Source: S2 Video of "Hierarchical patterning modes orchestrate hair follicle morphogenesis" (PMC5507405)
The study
The authors culture pieces of dorsal skin from mouse embryos, alter signalling pathways in them, and film and track cells to ask how the regular arrangement of hair follicles arises. A follicle rudiment has an epidermal part (placode) and a cluster of dermal mesenchymal cells beneath it (dermal condensate).

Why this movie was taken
It illustrates the tracking of single dermal cells in skin with no stated added factors. The explant is from an E13.5 TCF/Lef::H2B-GFP embryo; this WNT/β-catenin reporter puts GFP (green) in nuclei and is used here to see dermal cells. Confocal imaging, 20X objective; tracking used maximum intensity projections. Randomly chosen cells were tracked by hand. White circle: boundary of the final condensate. Yellow tracks: cells that end inside it; red tracks: cells that stay outside. The first and last frames show one field with a white square, not explained in the caption; the layout between them is not stated. Printed clock 00:00 to 28:20 hrs; scale bar 100 µm in these frames.

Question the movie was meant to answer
How do individual dermal cells move before and during condensate formation, and where do the cells that end up in a condensate start from?

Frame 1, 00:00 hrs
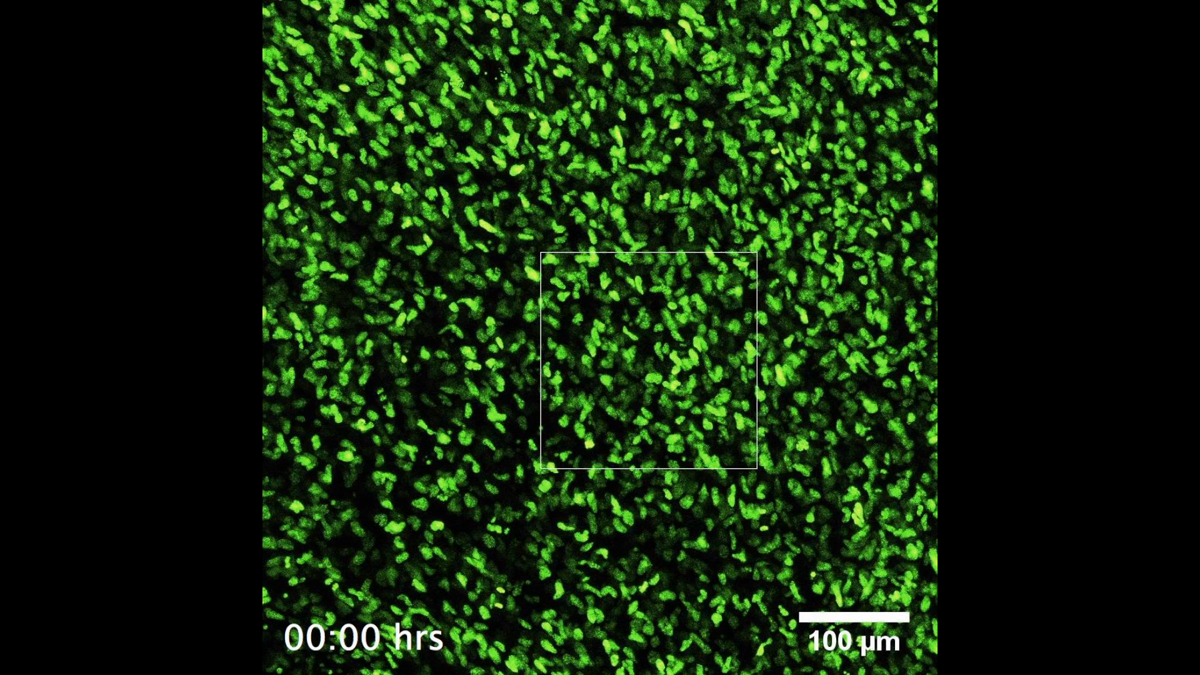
This is the dermal half of a developing hair follicle field: loosely packed mesenchymal cells lying beneath the epidermis of E13.5 back skin. From other work, epidermal WNT/β-catenin activity helps start placodes, which secrete FGFs, notably FGF20, that promote gathering of the mesenchyme below into dermal condensates. Condensates form mainly by cell movement rather than local proliferation. Tracking will test whether their cells come from close by or far away, and whether they wander at random before moving inward. With no stated added factors, this should show the skin's own behaviour.

At the start the dermis looks unpatterned. H2B-GFP marks nuclei throughout the field, so WNT-responsive cells are widespread rather than confined to future follicle sites. Brightness varies from cell to cell, but because H2B-GFP is long-lived, it reports accumulated as well as current signalling. Nuclei are round to elongated, many separated by dark gaps, and neighbours often point in different directions, as expected of individual mesenchymal cells in loose matrix. Density is uneven, somewhat higher toward one side of the field, but no compact, rounded cluster stands out, even inside the roughly 200 µm square. Small apparent clumps may be nuclei overlapping in projection. One frame cannot show whether any cells are already biased toward a future condensate.

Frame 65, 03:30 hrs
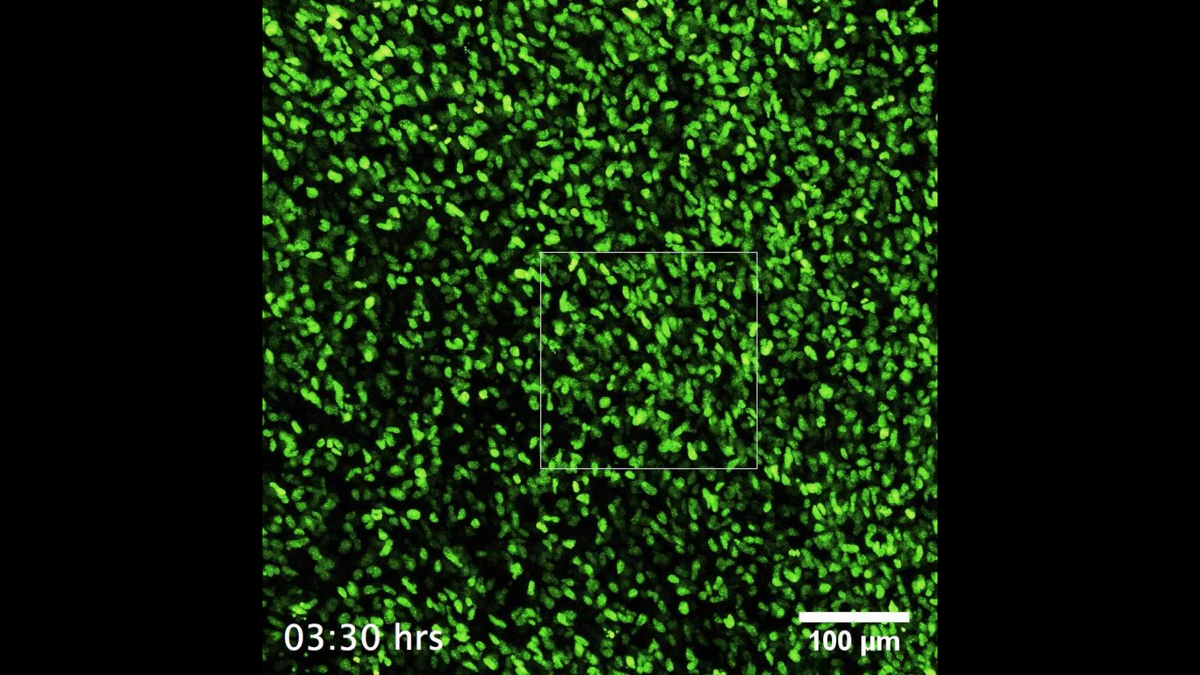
The dermal cells are motile but have not yet built a pattern. Over three and a half hours the tissue as a whole slides about 30 µm through the square, which alone replaces many of the nuclei seen there. When that drift is followed, the arrangement of neighbours still breaks up steadily, and only about a third of the initial match remains by 03:30, yet no group tightens into a lasting cluster. Elongated nuclei still point in varied directions, with no obvious inward streaming toward one site. This fits mesenchymal cells crawling individually through loose matrix and exchanging neighbours, probably before any local attractant or adhesion holds them together. Cells shifting in depth could add to the apparent rearrangement, and without tracks a weak directional bias would be missed.

The broad density difference across the dermis persists, so cell movement has neither evened it out nor turned it into follicle-sized spots. H2B-GFP stays widespread, with no follicle-sized patch of stronger signal; the stable reporter would be slow to reveal falling WNT activity.

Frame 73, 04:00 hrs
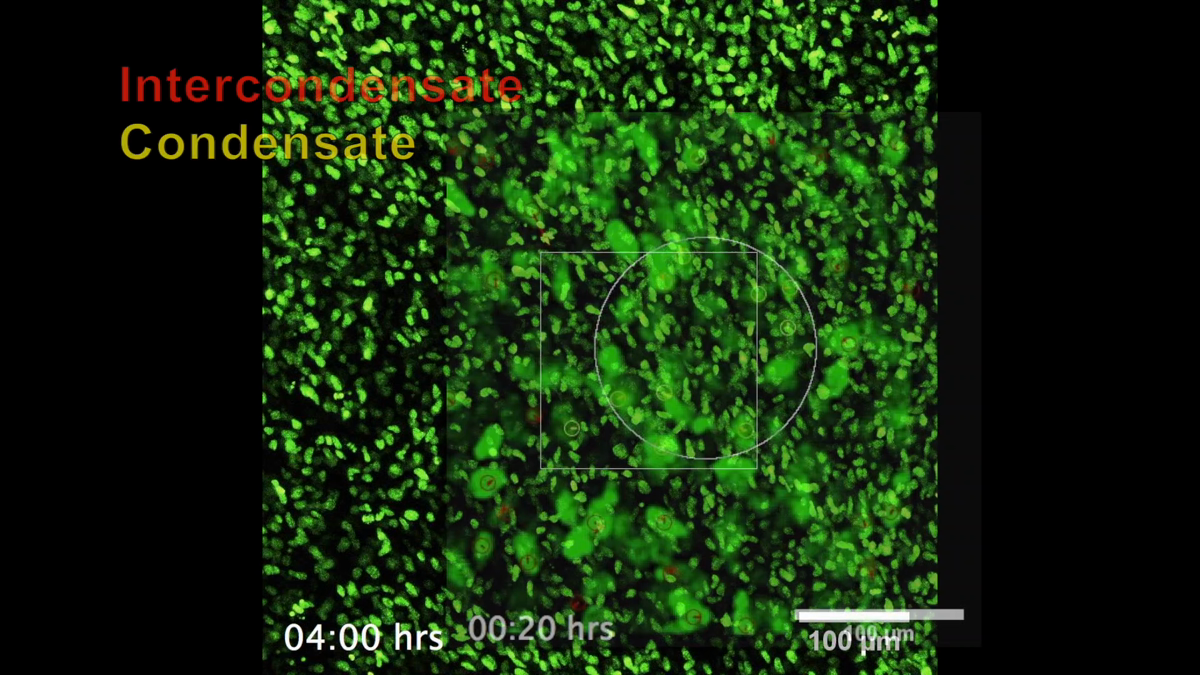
The dermis itself shows no new organisation here: over half an hour the WNT-reporter nuclei stay dispersed, with only small shifts in position and no condensate emerging. The large, diffuse bodies are not swollen or newly activated cells. They are nuclei of this same tissue, seen in a roughly threefold magnified view fading in over the wide field. Its clock starts from zero near 03:40 on the main clock, and its nuclei match the wide view of about that moment, so the two layers show the same time on different clocks.

That second layer begins the tracking of individual mesenchymal cells. Their labels are retrospective: the circle, about 66 µm across when matched to the wide field, marks where the condensate will end up, not a cluster that already exists. At this early time, some tracked future condensate members lie within the circle, and at least one starts outside it, while intercondensate cells are marked around it. Recruitment from nearby dermis is therefore plausible, but the tracks are still too short and faint to separate directed movement from random wandering.

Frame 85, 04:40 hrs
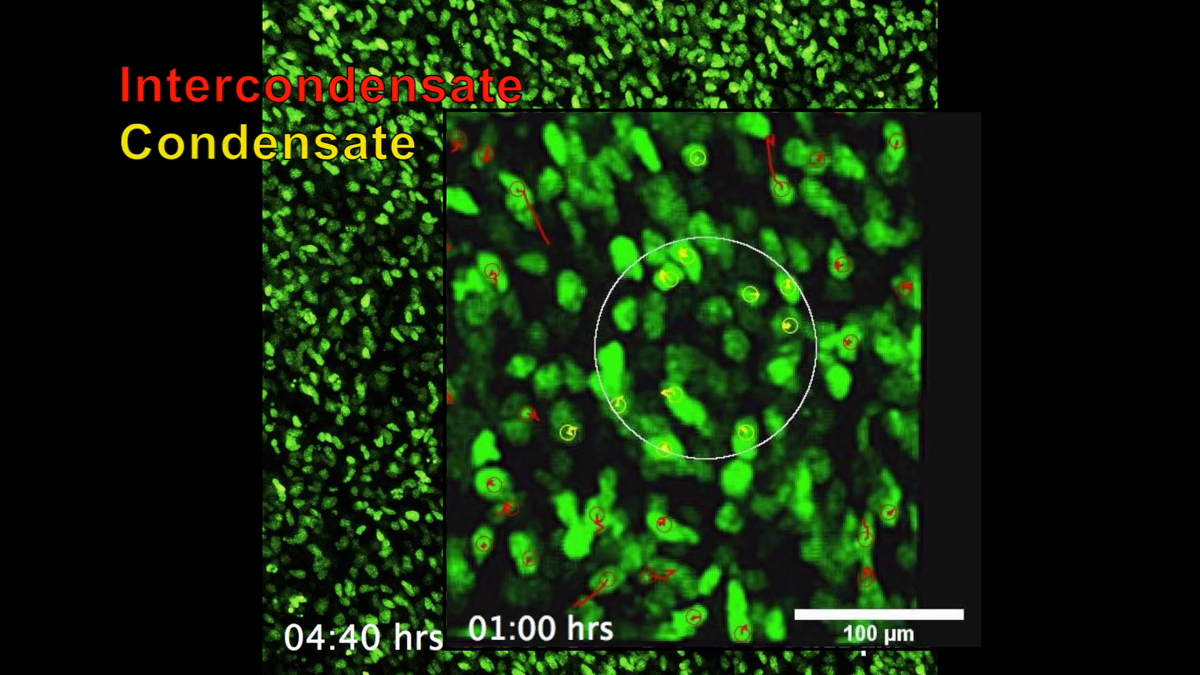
In the enlarged tracked view, clock now 01:00, the dermal cells are wandering rather than gathering. Most tracked nuclei have moved less than about one nuclear length, often along short, bent paths, as expected of mesenchymal cells probing loose matrix with little persistence.

The longest paths belong to three intercondensate cells. One heads away from the future condensate, while two move at least partly toward its level, so early movement in that direction does not by itself predict fate. Much of their displacement was complete by about 00:50, suggesting short bursts of movement, although overlap in projection could exaggerate such jumps.

The clearer tracks show about nine future condensate cells already within or at the edge of the final boundary and two clearly outside, strengthening the case for a mostly local origin with some recruitment. Nuclei inside remain spaced apart, with no packing or shared inward motion. Attraction or retention is probably still weak, but one hour of tracks cannot exclude a slight bias.

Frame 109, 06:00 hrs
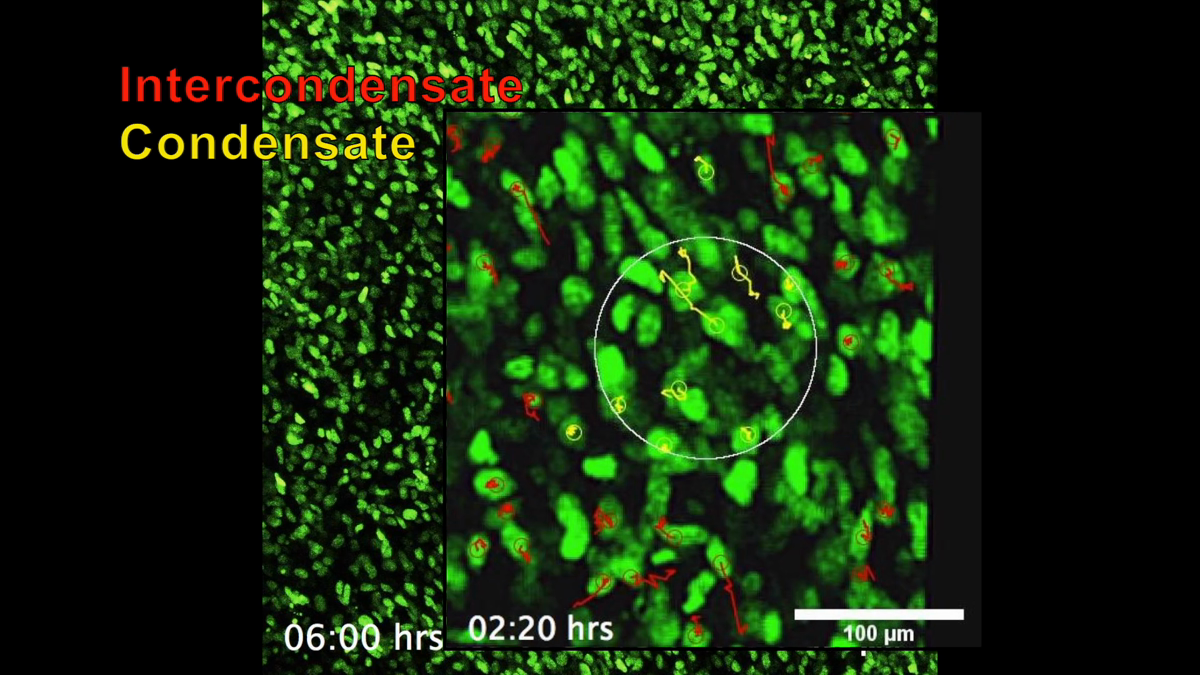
The dermal cells are moving in bursts separated by pauses, and future condensate members do not yet share an inward course. One member near the upper boundary advances nearly two nuclear lengths toward the centre, mainly in two steps around 01:10 and 01:40 on the tracking clock, and its neighbour follows more gradually. A third heads outward until about 02:10, then turns partly back, while members along the lower boundary barely move. Of the two outside, the upper one shifts slightly inward and the other stays nearly in place.

An intercondensate cell below makes a similarly long run toward the circle, then slows, while the earlier long-path cells have largely stalled. Speed and brief inward heading therefore still do not separate the fates. This resembles intermittent crawling through loose matrix, as cells make and release adhesions; any attractant bias is probably weak or local.

The surrounding mesenchyme is also proliferating: an untracked cell beyond the upper-right boundary condenses its chromatin and splits into two compact nuclei between about 01:40 and 02:10. Nuclei inside the boundary remain loosely spaced, so condensation is not yet evident.

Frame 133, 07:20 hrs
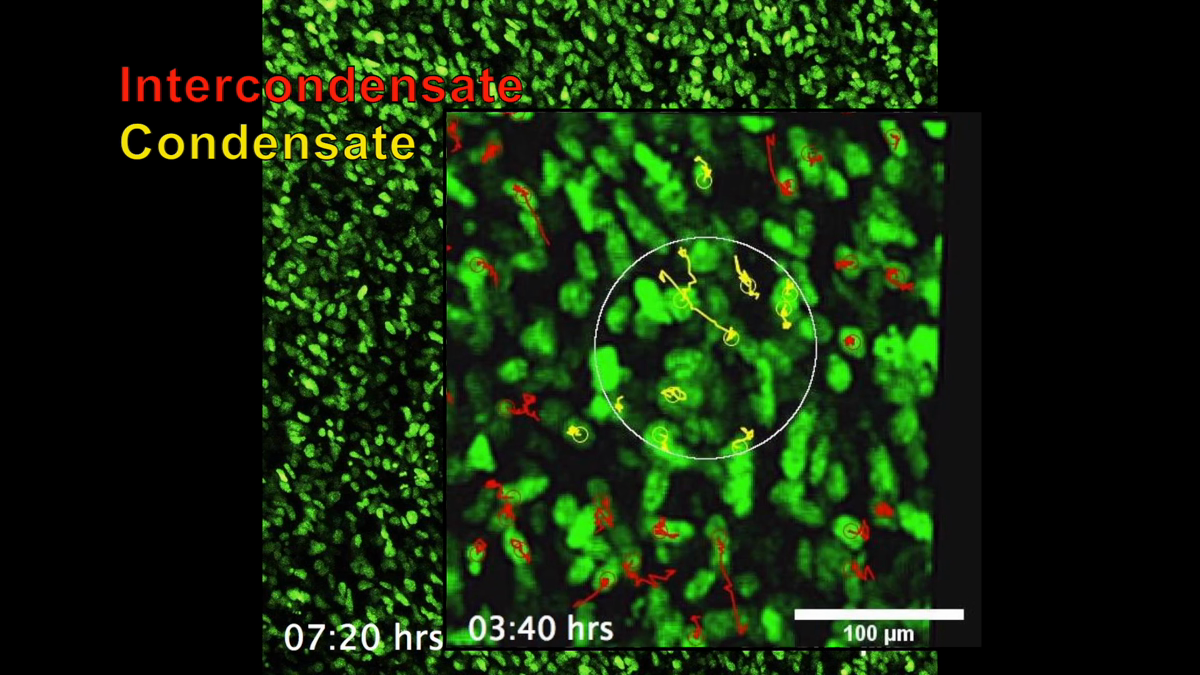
The dermal cells have mostly settled into short, back-and-forth steps, and future condensate members still do not converge. The member that ran inward from the upper boundary advances until about 02:50 on the tracking clock, then shuffles in place beyond the centre. The neighbour that had wandered outward retraces part of its path inward but reverses briefly on the way. One cell deeper inside loops around its own position, and one lower-boundary cell drifts outward while another edges inward. The two members outside gain only a little ground.

Among intercondensate cells, the one making the long run from below advances again by about half a nucleus, while one on the left moves away. Its renewed approach reinforces that brief inward heading does not mark fate.

These cells probably keep making and breaking weak contacts with matrix and neighbours, with little directional persistence. Nuclei inside remain spaced, so neither strong attraction nor retention is evident. One left-boundary member loses its position marker, so its later movement cannot be judged.

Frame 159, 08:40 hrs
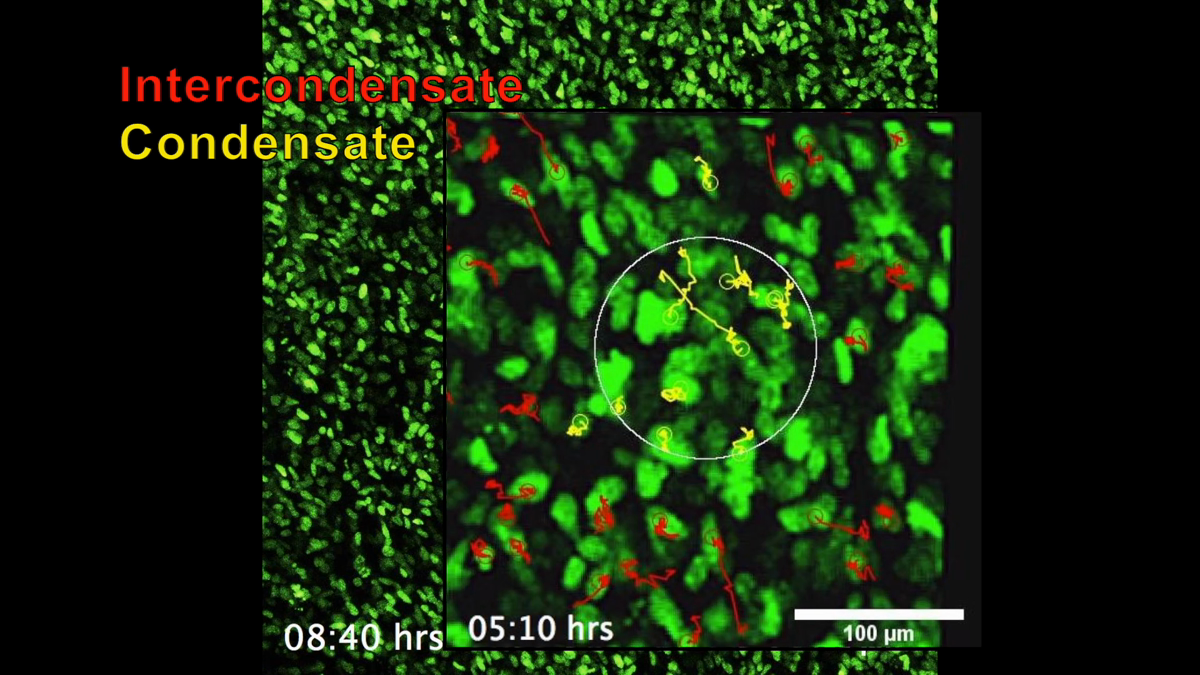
The dermal cells are still wandering in bursts, but two future condensate members now draw close together. This pair, just inside the boundary on the right, starts about half a nuclear length apart and ends almost overlapping, having shifted slightly inward. That could be transient contact or early adhesion, though the projection may merely superimpose cells at different depths.

No general convergence follows: the earlier inward runner drifts farther beyond the centre, its former neighbour edges only slightly inward, and a third member steps sideways. The deep cell keeps circling in place, and the lower-boundary members barely move.

Intercondensate cells make the largest moves. One at lower right jumps nearly a nuclear length between 04:20 and 04:40 on the tracking clock, as two nuclei overlap there, then stops. Another enters from above along a path of nearly two nuclear lengths. Crawling capacity therefore still does not mark fate.

The dermis keeps proliferating right beside the future condensate: an untracked cell just outside its upper-left boundary divides between about 04:00 and 04:20, leaving one compact daughter on the boundary and the other farther out. The left-boundary member's marker returns near its old position, so the earlier loss was only intermittent display.

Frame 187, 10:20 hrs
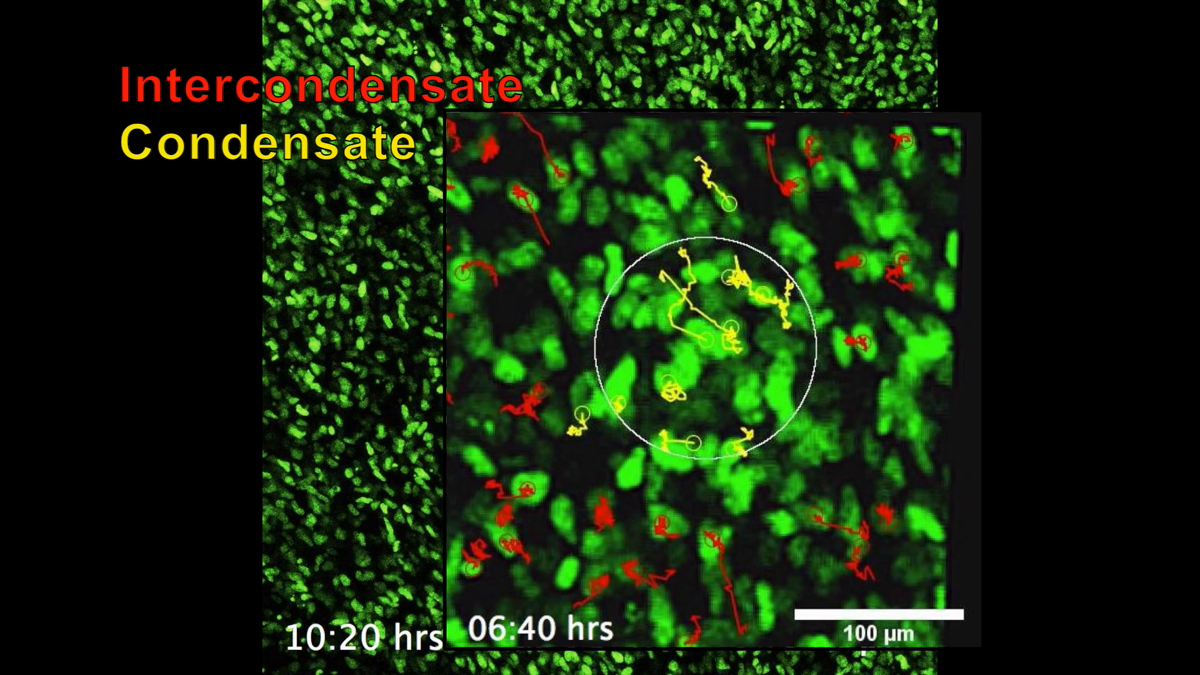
The dermal cells now give the first hint of inward movement among future condensate members, though it comes as separate bursts rather than one stream. The upper-boundary member that had only edged inward jumps about a nuclear length to near the centre, mostly between 05:50 and 06:10 on the tracking clock, then pauses. The upper outside member gains more than half a nuclear length toward the boundary, mostly late. The close pair on the right shifts inward slightly and stays together, so contact or adhesion is more plausible, although overlap in depth remains possible.

Other members show no such bias: one slides along the lower boundary after about 06:10, the earlier runner steps back beside the new arrival, and the deep cell keeps circling. Intercondensate cells mostly shuffle locally, unlike in the previous interval. A local attractant such as FGF20 may be starting to bias crawling, but chance runs among cells selected by their final position could look the same. No compact condensate has formed.

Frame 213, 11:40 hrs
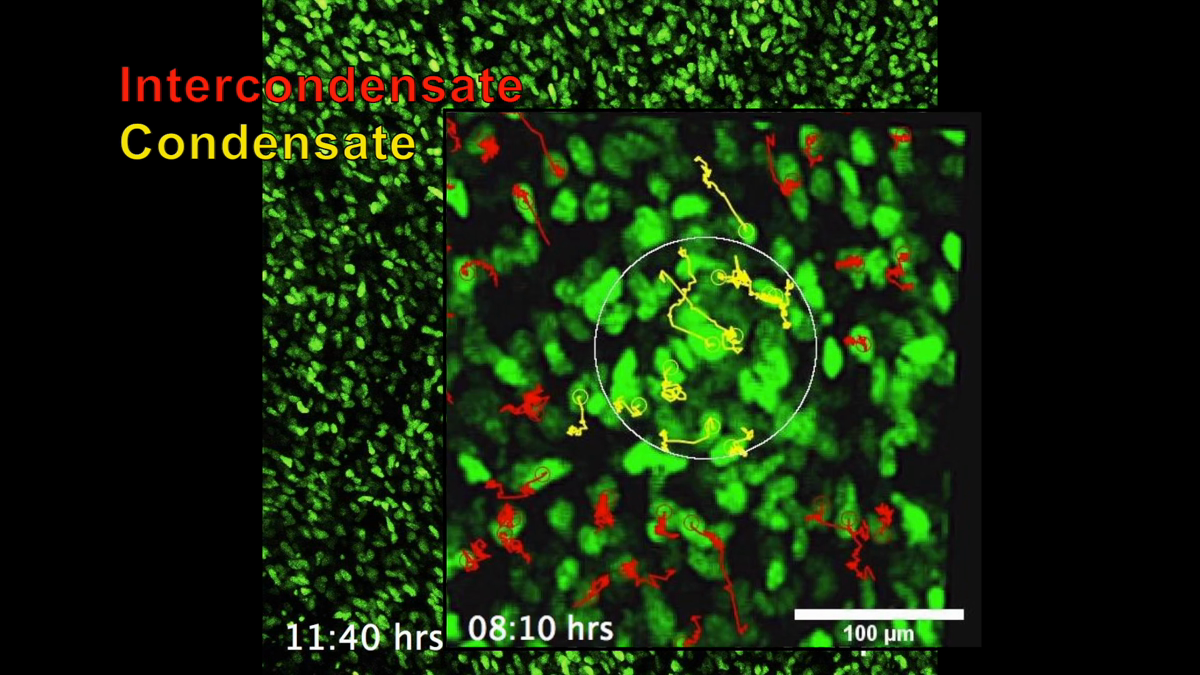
The inward bias is becoming clearer: several future condensate members now step toward the centre, each in its own burst. The upper outside member keeps a nearly straight course and gains about one nuclear length, reaching the edge of the final boundary by 08:10 on the tracking clock. The lower-boundary member turns from sliding along the edge to moving inward by about 07:10, then pauses. The left-boundary member jumps inward over the same period and then jitters, and the deep cell breaks out of its loop with a late step toward the centre. The two members already near the centre barely move, as if retained.

Arrivals from different sides followed by stalling fit a local attractant, perhaps with growing adhesion. The bias is incomplete: the left outside member moves mainly sideways, the right-hand pair slips slightly outward, and a few intercondensate cells also step toward the circle. Nuclei inside look slightly more crowded, but gaps remain and no compact condensate exists.

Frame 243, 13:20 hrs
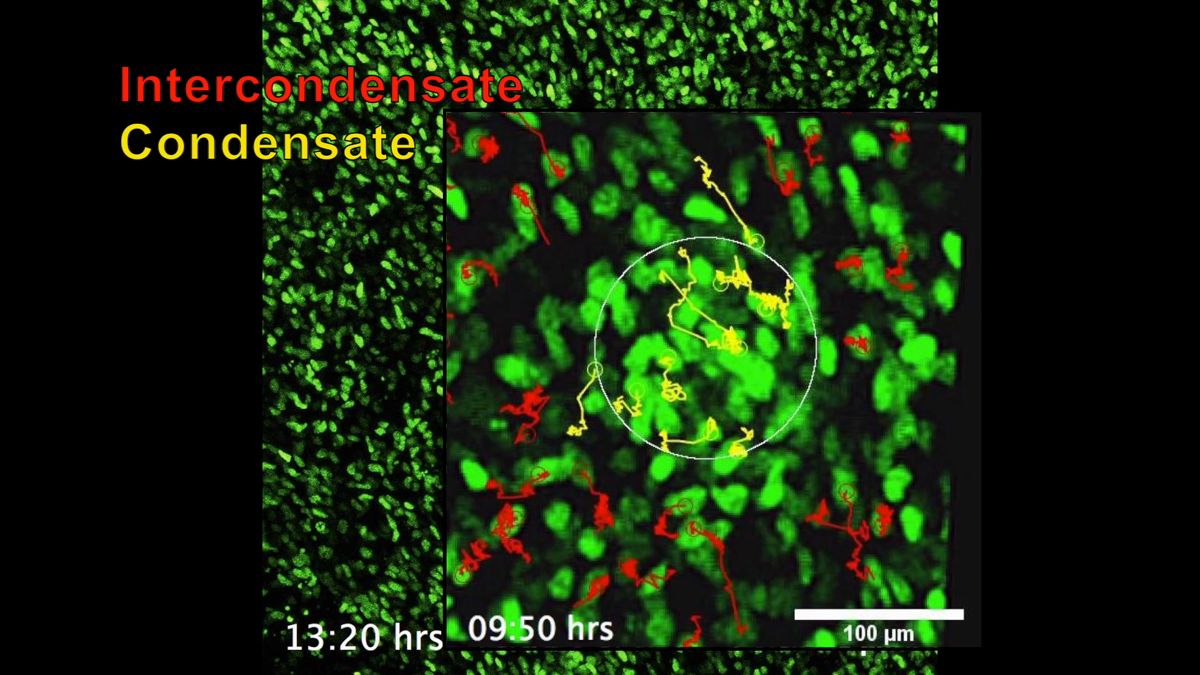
The mesenchyme is starting to condense: nuclei around and below the centre of the final boundary now crowd into a loose cluster, with clearer gaps along its left and lower flanks. Because many of these nuclei are untracked and the view is a projection, some of the crowding may be cells overlapping in depth.

The left outside member, undirected until now, turns inward and reaches the boundary, covering most of roughly a nuclear length after 09:10 on the tracking clock. The upper outside member slows at the opposite edge. One of the right-hand pair and the left-boundary member make short steps inside, while the two central members stay put.

Recruitment from both sides with retention at the centre strengthens the case for a local attractant plus growing adhesion. Intercondensate cells remain mobile: one at lower left steps about a nuclear length toward the circle's level late on, while another on the left moves away. Thus fates differ more in sustained direction and retention than in ability to crawl.

